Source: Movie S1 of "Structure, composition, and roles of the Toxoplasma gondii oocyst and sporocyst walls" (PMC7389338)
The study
A review of how the walls of the Toxoplasma gondii oocyst (the stage shed in cat faeces) and of the sporocysts inside it are built, what they are made of, and what they do in the environment and in the host. A sporulated oocyst holds two sporocysts, each with four sporozoites.

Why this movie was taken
It illustrates a mechanical test of the walls. A single oocyst (labelled) in RPMI medium is held by a micropipette, at left, under controlled aspiration (5 cm H2O). A home-made glass needle (labelled), at right, is pressed on the oocyst surface with different levels of force. Single greyscale transmitted-light view; no stain or fluorescent marker is mentioned, and the strain is not stated. The printed clock runs from 0.0 to 15.9 sec. Scale bar 5 µm.

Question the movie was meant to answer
How do the oocyst and the sporocysts inside it respond when a needle is pressed against them, and does the response change with the force applied?

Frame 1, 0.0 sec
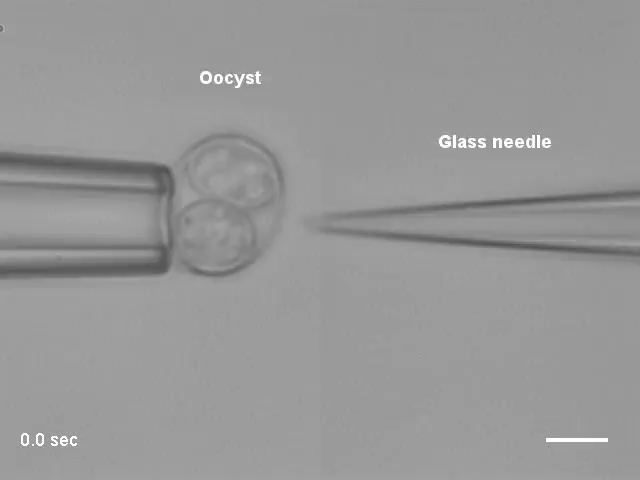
The system is a sporulated *Toxoplasma* oocyst, a dormant package that protects infective sporozoites outside the cat until a new host swallows them. Its two sporocysts lie side by side within the oocyst wall, each with its own wall around uneven, refractile contents, presumably sporozoites plus residual material, though the four sporozoites cannot be counted here. From other work, the oocyst wall is a thin bilayer of cross-linked, tyrosine-rich proteins, with lipids and β-1,3-glucan. The sporocyst wall is built differently: its inner layer is made of curved plates joined by sutures, which come apart during excystation in the gut. Both barriers must therefore resist environmental stress yet eventually release the parasites.

The needle will test how local force is shared between the two walls: whether the outer one dents, stiffly resists or springs back, and whether the sporocysts deform or simply shift.

For now the oocyst is unindented. It is about 9 by 11 µm, with a smooth, continuous outline, and the needle tip is still roughly 2 µm away. Suction holds it without visibly drawing the wall into the pipette, so the wall withstands this mild load. Both sporocysts look rounded and intact, and a clear, probably fluid-filled space separates them from the wall facing the needle, so that stretch of wall has no sporocyst directly behind it.

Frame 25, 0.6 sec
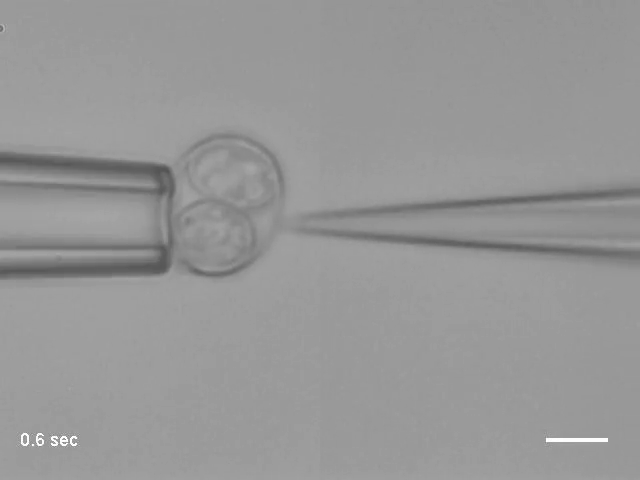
The oocyst has not yet responded mechanically. The needle has crossed the gap and its tip now reaches the wall, or lies within a fraction of a micron of it, yet the wall keeps its smooth curve and both sporocysts keep their shape and position. Any force so far is therefore too small to produce a visible dent. First contact cannot be timed exactly, because the fine tip is blurred where it meets the thin wall.

The oocyst also stays seated on the pipette without rolling or sliding, so a later dent could be read as wall deformation rather than movement of the whole oocyst.

The tip faces the fluid-filled space just outside the cleft between the two sporocysts. A push here should first load the oocyst wall alone. Only if that wall bends inward far enough would the sporocysts probably be touched, and they might then be squeezed or simply pushed apart.

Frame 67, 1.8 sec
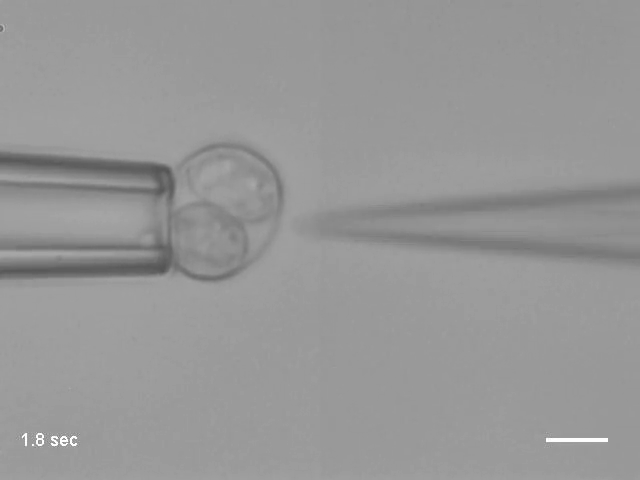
The oocyst answers this first light touch mainly by moving as a whole rather than by denting. At about 0.8 s, within 0.1 s and with the needle tip at its wall, it slips or rolls by roughly half a micron along the pipette mouth. It then holds that new position while the tip stays against it until about 1.4 s. Both sporocysts travel with the wall, and different refractile detail and granules come into view inside them, as expected if the oocyst rolls, without any squeezing.

In the same instant a rounded contour about 1 µm across appears just inside the pipette mouth, and it stays there. It could be a small bulge of wall seated in the mouth after the roll, or debris sucked past a briefly loosened seal.

The needle then withdraws and goes out of focus. The wall is left smoothly curved, with no visible dent or break, but the oocyst does not return to its starting position. The lasting change is therefore probably in how it sits on the pipette, not a permanent deformation of the wall. The earlier idea that firm seating would let us read movement as wall deformation now needs caution, because the oocyst can shift under load. With no clear dent, this contact does not yet show how stiff or elastic the wall is.

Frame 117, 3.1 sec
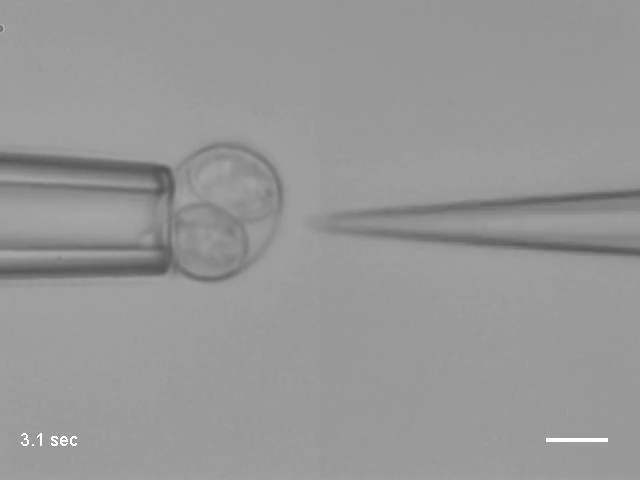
The oocyst is essentially at rest and shows no delayed response to the first touch. The needle makes one more brief approach at about 2.0 s, its tip reaching or nearly reaching the wall, and by 2.2 s it has backed off. The wall neither dents nor shifts. For the rest of the interval the tip waits about 2 µm away.

During this unloaded second the oocyst keeps its outline and its new seat on the pipette. That supports the idea that the earlier movement was a slip or roll to another stable position, since a wall slowly recovering its shape would probably keep changing. Both sporocysts stay rounded and in place against each other. The refractile detail in the sporocyst farther from the pipette looks slightly different at the end, but a small focus change could account for this, so it is not evidence of sporozoite movement. Wall stiffness remains untested until a firmer push.

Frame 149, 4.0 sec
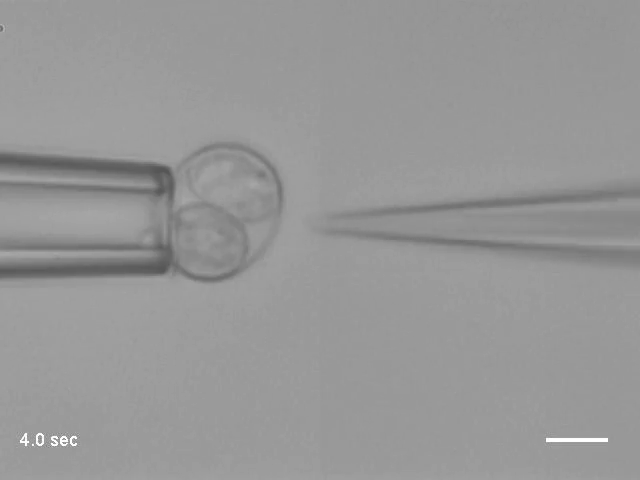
The oocyst remains unloaded and mechanically quiet. Its wall keeps the same smooth curve and the same seat on the pipette, and both sporocysts hold their outlines and positions against each other. The needle stays about 2 µm away while its height or tilt is adjusted, so nothing here tests wall stiffness.

The one possible change is inside the sporocyst farther from the pipette. A dark granule near its outer side appears roughly 1 to 1.5 µm from its earlier position, farther from the other sporocyst, while the sporocyst wall stays still. The pipette and oocyst wall remain about equally sharp, so the focus change I suggested earlier for this sporocyst's altered detail is now less convincing. The contents may therefore have some freedom to move inside a fixed wall, through drifting residual material or perhaps a sporozoite shifting. Different granules coming into view could also explain it, so this does not establish parasite motility.

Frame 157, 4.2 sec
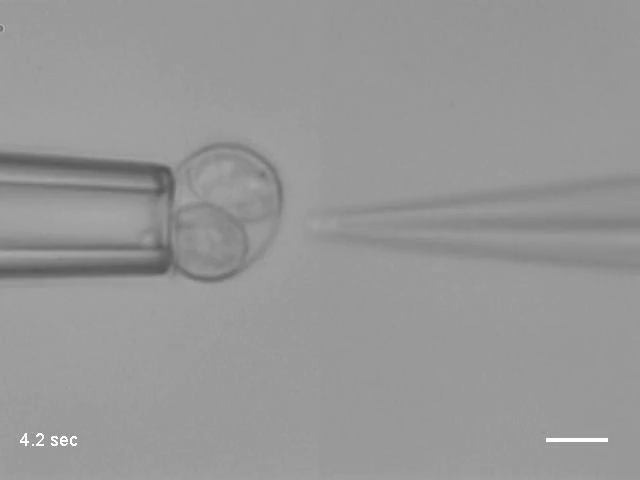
The oocyst stays unloaded and does not visibly change over these 0.2 s. Its wall keeps the same curve and seat on the pipette, and both sporocysts stay rounded and pressed against each other. The dark granule in the sporocyst farther from the pipette also holds its place, so its earlier apparent shift is not continuing as a steady drift. This interval is too short to separate a brief movement of the contents from a change in which granules are in view.

Only the needle changes: it goes out of focus while the oocyst and pipette stay equally sharp, so it has probably been raised or lowered, with its tip still about 2 µm from the wall. Its height matters for the next contact. A push at the oocyst's equator would mainly test wall bending, whereas one above or below it would more readily roll the whole oocyst, as the first touch may have done.

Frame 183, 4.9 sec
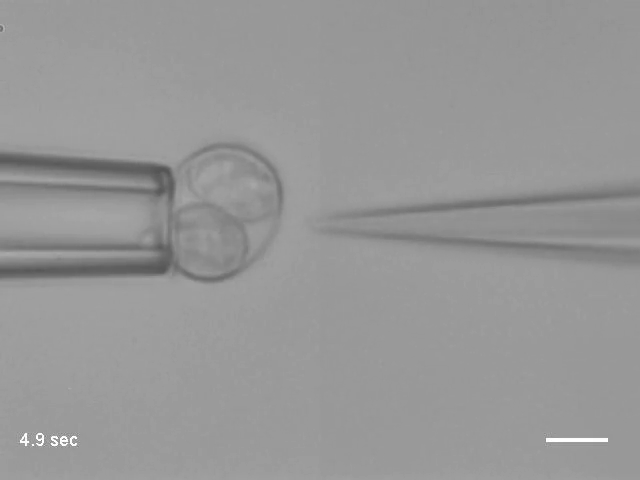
The oocyst stays unloaded and mechanically quiet. Its wall, its seat on the pipette and both sporocyst outlines do not change, so suction alone still causes no visible creep in the roughly four seconds since the first touch displaced it. In other work, too, oocysts held by more than 5 cm H2O of suction did not visibly deform (PMC5027544).

The dark granule near the outer side of the sporocyst farther from the pipette is clear until about 4.4 s, then becomes fainter, but it can still be made out at 4.9 s within a few tenths of a micron of where it was. The contents therefore seem to jitter or change focus slightly inside a fixed wall, which needs neither a drift across the sporocyst nor a moving sporozoite. Parasite motility remains unproven.

From about 4.7 s the needle sharpens while its tip stays about 2 µm away. It is now closer to the oocyst's focal plane, so the next push should load the wall more directly and be less likely to roll the oocyst.

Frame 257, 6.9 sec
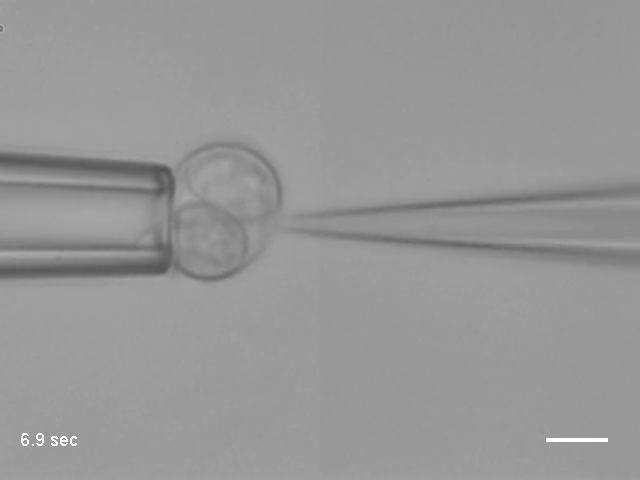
The oocyst wall now dents for the first time. Until about 6.6 s it stays unloaded, with the same shape and seat while the needle's height is still being adjusted. The tip then crosses the last 2 µm or so, and between about 6.8 and 6.9 s the wall facing the fluid-filled space bends inward by roughly 1 µm, turning its outward curve into a shallow hollow around the tip. The needle advances a little under 1 µm in the same 0.1 s, so most of its travel goes into bending the wall.

The oocyst shifts by no more than about 0.1 to 0.2 µm, less than the half-micron slip at the first touch. A more in-plane push, as expected from the needle's new height, therefore tests the wall itself.

The hollow is only a few microns wide and the rest of the outline keeps its curve, which is how a thin, flexible shell would yield under a point load. Its edge reaches the corner of the farther sporocyst that touches the wall there, so that corner may be pushed in slightly, while the nearer sporocyst keeps its outline. Whether the dent recovers cannot be judged until release.

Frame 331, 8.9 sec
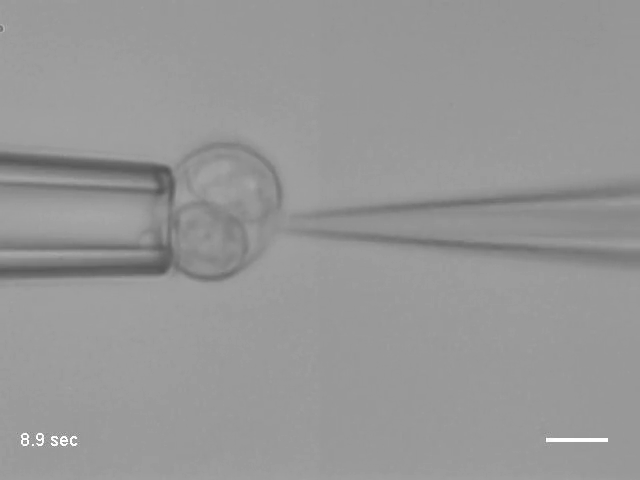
The oocyst wall deepens its dent under sustained contact and then snaps back, showing that this deformation is elastic. The hollow over the fluid-filled space grows to about 1.4 µm by 7.7 s. As the needle withdraws, the hollow first shrinks gradually, but about 0.8 µm of it remains after the tip has already moved back beyond the wall's resting position. Between about 7.97 and 8.03 s the wall then pops out to its full smooth curve. A dent that survives briefly without support and flips out abruptly is typical of a thin elastic shell, like a pressed table-tennis ball.

The oocyst barely shifts on the pipette. The nearer sporocyst keeps its outline, but the corner of the farther one next to the dent is pushed inward with the wall and rounds out again at the snap, so some load does reach an inner wall, and that wall recovers too.

After release a dark granule lies in the farther sporocyst about 1.4 µm from the earlier one. The push may have stirred or tilted the contents, or it may be a different granule. At about 8.8 s the needle returns, and by 8.9 s the wall is dented by about 1 µm again at the same place.

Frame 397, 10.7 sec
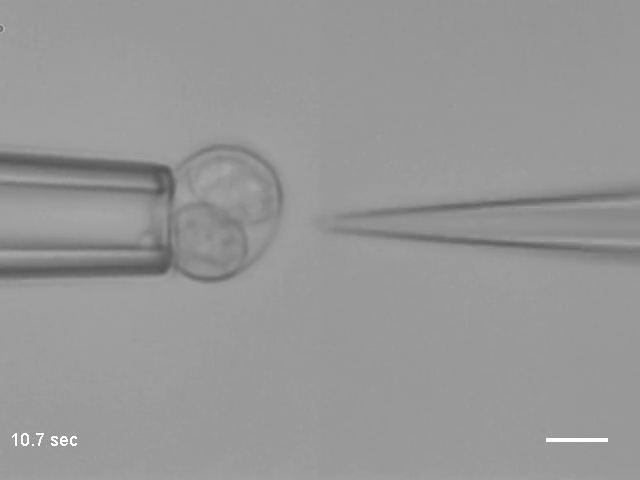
The oocyst wall again bends inward under the needle and again snaps back once released. The dent deepens slowly as the needle advances, reaching about 1.5 to 1.7 µm near 9.8 s, slightly more than in the previous push. The needle then draws back, and from about 10.2 to 10.3 s the wall is still hollowed by about 1 µm although the tip has left it. It flips out to its smooth convex curve between about 10.34 and 10.40 s, and it keeps that shape as the needle moves about 3 µm away.

The repeat at the same place shows that the first dent left no visible crease. The short delay before the snap suggests that the hollow is briefly stable by itself. Some engineered viscoelastic shells also hold an inverted shape for a while before snapping back (PMC9922547), but whether this wall is viscous cannot be told from two releases.

The oocyst keeps its seat. The nearer sporocyst moves by only about 0.1 µm, while the farther sporocyst's corner next to the dent is pressed in and recovers with the wall. The granule in the farther sporocyst blurs and reappears during these changes, which says little about motility.

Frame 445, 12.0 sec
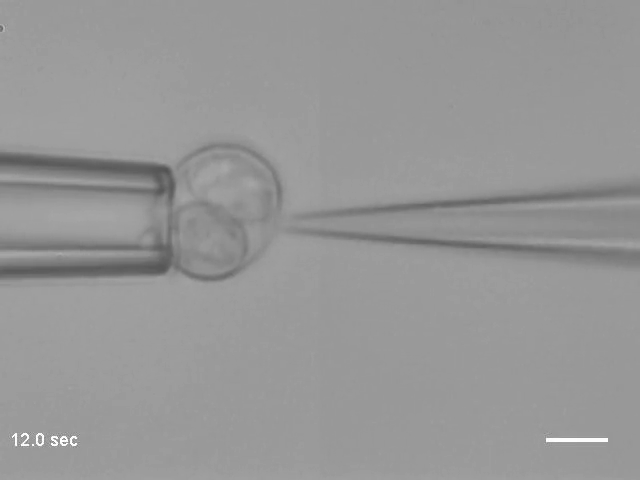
The oocyst rests unloaded with its wall smoothly convex for most of this interval, then dents again as the needle returns. The tip closes the 3 µm gap mainly after 11.1 s and meets the wall at about 11.85 s, over the same fluid-filled space near the sporocyst cleft. By 12.0 s the wall there is bent inward by about 0.9 µm. It yields at the same place and just as quickly as in the two earlier pushes, so the previous snap-backs have not visibly weakened or stiffened it.

The oocyst keeps its seat, and the nearer sporocyst keeps its outline. The corner of the farther sporocyst next to the dent starts to be pressed in, as before.

The dark granule in the farther sporocyst is clearest at about 11.1 to 11.3 s and can still be seen until about 11.85 s, while the needle approaches and sharpens. It blurs only as the wall dents. Its disappearance here therefore goes with the contents being disturbed or tilted by the push rather than with refocusing of the needle, and it gives no evidence of sporozoite movement.

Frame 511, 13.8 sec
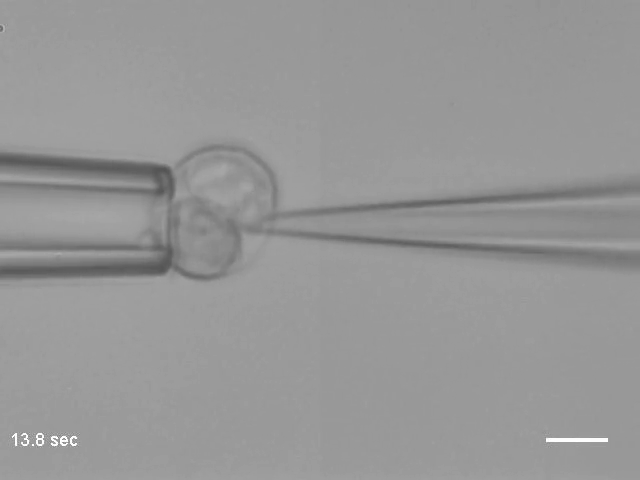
The oocyst is now indented far enough for the load to reach both sporocysts. The dent first deepens to about 1.4 to 1.7 µm by 12.6 s, as far as the earlier pushes went. The needle then advances about another 2 µm in small steps until 13.8 s, and by about 12.8 s the infolded wall has closed the fluid-filled space and lies against the sporocysts at their cleft. At the end the tip is about 3.5 µm inside the former outline. The far side of the oocyst shifts by only about 0.3 µm toward the pipette, so most of this travel is not the whole oocyst sliding.

The sporocyst nearer the pipette has its needle-facing side pushed about 0.6 µm toward the pipette and looks slightly narrower, with its wall still continuous. Squeezing against the pipette, or a small tilt, could explain this.

The oocyst wall has probably folded inward around the tip, continuing the elastic dents of the earlier pushes. A faint arc of the former outline persists beside the needle, which could be the rim of a narrow fold above or below the tip, though puncture, or the needle passing over or under the wall, remains possible. No contents visibly escape.

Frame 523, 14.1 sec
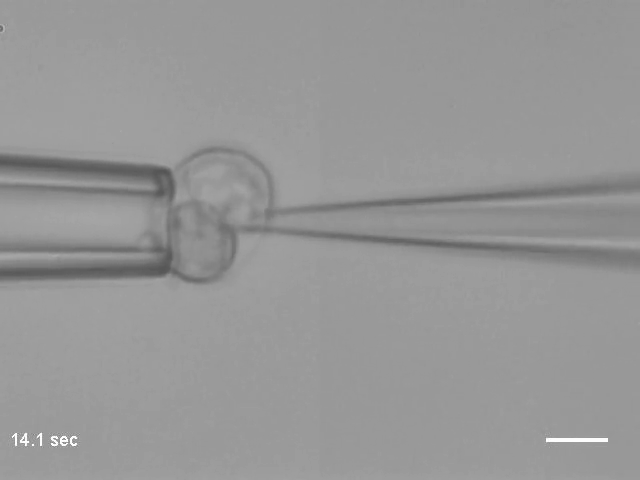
The push deepens, and the sporocyst nearer the pipette now seems to change shape as well as move. Over about 0.3 s the needle advances by almost 1 µm into the cleft, while the outer edge of the other sporocyst follows by only about 0.3 µm, so most of the travel is still local deformation.

The oocyst also starts to push sideways on what holds it. The pipette shifts by about 0.15 µm toward the nearer sporocyst's side and the needle by about 0.2 µm toward the farther sporocyst's side. Such opposite movements suggest that both are being bent elastically as the oocyst resists being wedged apart, which makes them a rough gauge of load.

Pinned against the pipette mouth, the nearer sporocyst narrows by roughly 0.3 µm. Its side facing the tip looks flattened or slightly hollowed, while its outline stays continuous. This favours squeezing, although a small tilt could still contribute. The sporocyst wall is therefore probably flexible enough to bend without its plates visibly separating.

The oocyst wall's faint arc still crosses the needle's path. A narrow, funnel-like fold would leave wall visible above or below the tip, but puncture or an out-of-plane needle remains possible. No contents visibly escape.

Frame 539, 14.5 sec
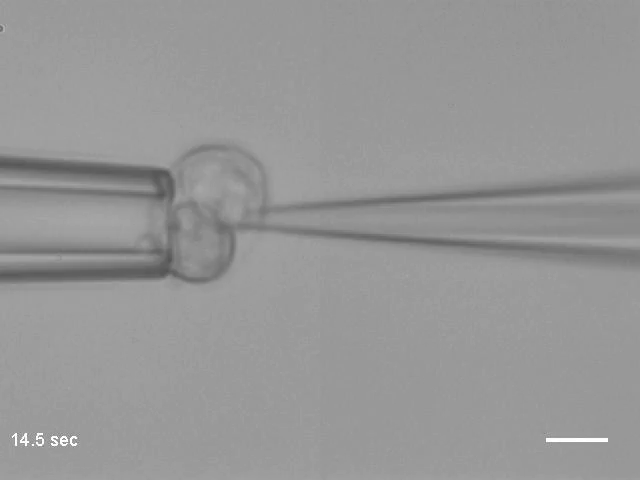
The firm push continues slowly, and the load now visibly displaces the part of the oocyst holding the sporocyst farther from the pipette. Over 0.4 s its outer edge creeps about half a micron toward the pipette, and its free end moves about 0.4 µm away from the cleft relative to the pipette. Slight compression, or pivoting around the wedged tip, could produce this. The needle advances by a similar half micron, so little extra indentation is being added relative to that edge.

The sideways load keeps building. The pipette and needle each shift by about another 0.15 µm in opposite directions, so the oocyst is still resisting rather than giving way.

The nearer sporocyst stays pinned against the pipette and narrows little further, but the hollow facing the tip looks a bit more distinct. Its outline remains continuous, suggesting that its wall bends under sustained load without visible rupture.

The oocyst wall's faint arc across the needle is now harder to see. Deeper infolding, slight tilt or puncture could explain this. No contents visibly escape, and only withdrawal could show whether this deep fold springs back as the shallow dents did.

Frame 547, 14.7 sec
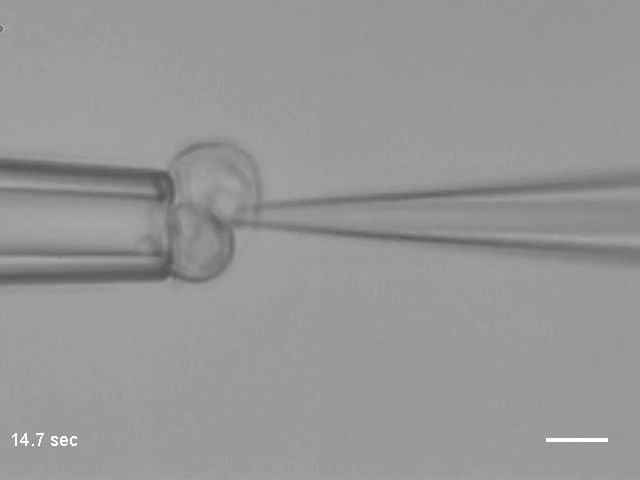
The load on the oocyst now shifts toward the farther sporocyst, and the nearer sporocyst begins to recover its shape while the needle is still wedged in the cleft. Within about 0.2 s the needle advances by roughly another half micron or more and slides sideways by about 0.2 µm toward the farther sporocyst, while the pipette shifts by nearly as much the opposite way. The sideways load is therefore still climbing. The lobe holding the farther sporocyst moves roughly half a micron toward the pipette and about 0.4 µm away from the cleft relative to it. Its pipette-facing side now shifts too, so this looks more like sliding or pivoting along the pipette mouth than further compression.

Meanwhile, the nearer sporocyst stays against the pipette, but its hollowed side becomes smoother and more convex. That is a first hint that its wall bends elastically and springs back once local pressure eases, though rotation or tilt could also hide the hollow.

The oocyst wall still appears drawn into two lobes around the tip, with no visible escape of contents. Infolding and puncture remain unresolved.

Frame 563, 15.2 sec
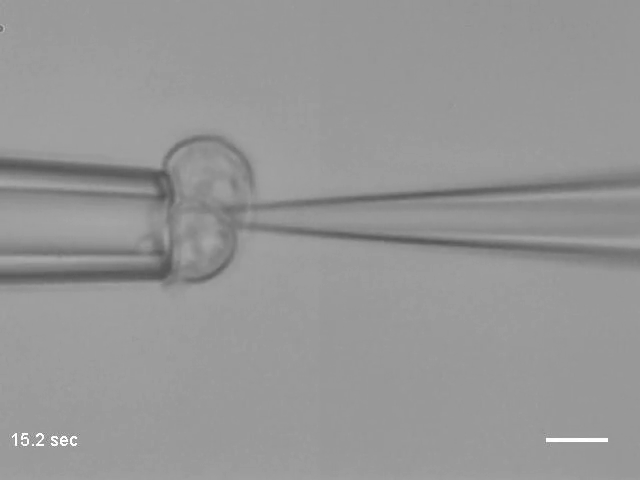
The oocyst bends further around the advancing needle, mainly by swinging the lobe with the farther sporocyst toward the pipette. Most of that movement comes before about 15.0 s. The lobe moves about half a micron toward the pipette and a similar distance away from the cleft, until its edge slightly overhangs the pipette rim. The needle gains roughly 1 µm over the interval. The sideways deflection of pipette and needle peaks at about 14.8 s, at about 0.5 to 0.6 µm each, and then eases slightly, so the oocyst is probably rolling and folding into a shape that carries less load.

The nearer sporocyst keeps its hollow-free, domed outer side and becomes slightly wider, while its border with its neighbour flattens. This supports the elastic recovery suggested at 14.7 s, but the farther lobe's wall also comes into sharper focus, so rotation contributes to the apparent shape change.

The oocyst now looks kidney-shaped, with both lobes bounded by mostly smooth walls, which fits flexible walls better than brittle ones. The exception is a tiny dark projection that appears at the pipette rim, at the free end of the nearer sporocyst, at about 15.1 to 15.2 s. It may be the first material to leave, or debris.

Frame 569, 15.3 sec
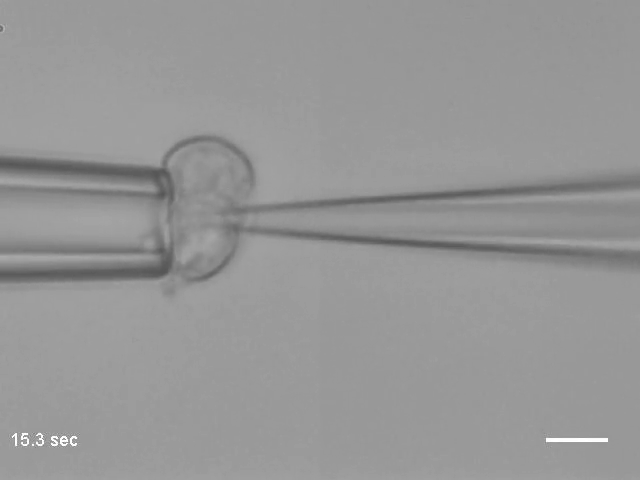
The oocyst appears to be giving way, and this is the first sign that a wall is failing. Within about 0.1 s the border between the sporocysts fades almost completely and their bright contents become duller and more even. The outer arcs of both lobes and the pipette stay about equally sharp, so a general focus change is unlikely, though rotation of the sporocysts could still hide their border.

In the same 0.05 s step as this fading, the bent pipette and needle both spring back by about 0.1 to 0.15 µm, even though the needle keeps advancing, by roughly 0.7 µm over the interval. The oocyst's resistance therefore drops suddenly, as expected if a wall tears or a sporocyst slips aside.

At the same time, the dark material at the pipette rim, by the free end of the nearer sporocyst, becomes a faint blob under 1 µm across and moves outward by about half a micron. The adjoining stretch of wall looks faint and irregular. Stored pressure may be expelling oocyst fluid or sporocyst contents through a small breach away from the tip. A wall bleb or dislodged debris could look similar. Neither lobe has collapsed, so any leak is still small.

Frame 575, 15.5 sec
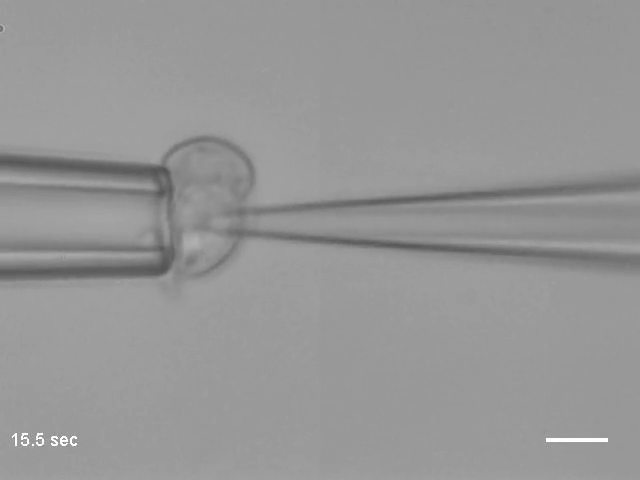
The oocyst's resistance keeps falling while the needle goes deeper. The needle advances by roughly another half micron, and the pipette and needle each swing back by about 0.2 µm, so most of the sideways load built up since 13.8 s has now been lost. The nearer lobe's free end draws in by only about 0.2 µm relative to the pipette and its wall becomes fainter, while the farther lobe keeps its smooth dome. Slight loss of volume or tilt could explain this.

Bright, refractile contents and a dark granule stand out again in the nearer lobe, behind a sharp edge that continues the needle's own side. The needle therefore seems to reach most of the way through the oocyst, within about 1 to 2 µm of the pipette mouth. It has probably pierced the wall or forced its way between the sporocysts, though passing over or under them is still possible. The return of internal detail shows that the sporocysts' order was not simply lost at 15.3 s, so rotation probably explains part of that fading.

The blob at the pipette rim spreads into a fainter smear without growing much. This fits a small leak dispersing, although drifting debris is still possible. Neither lobe has collapsed.

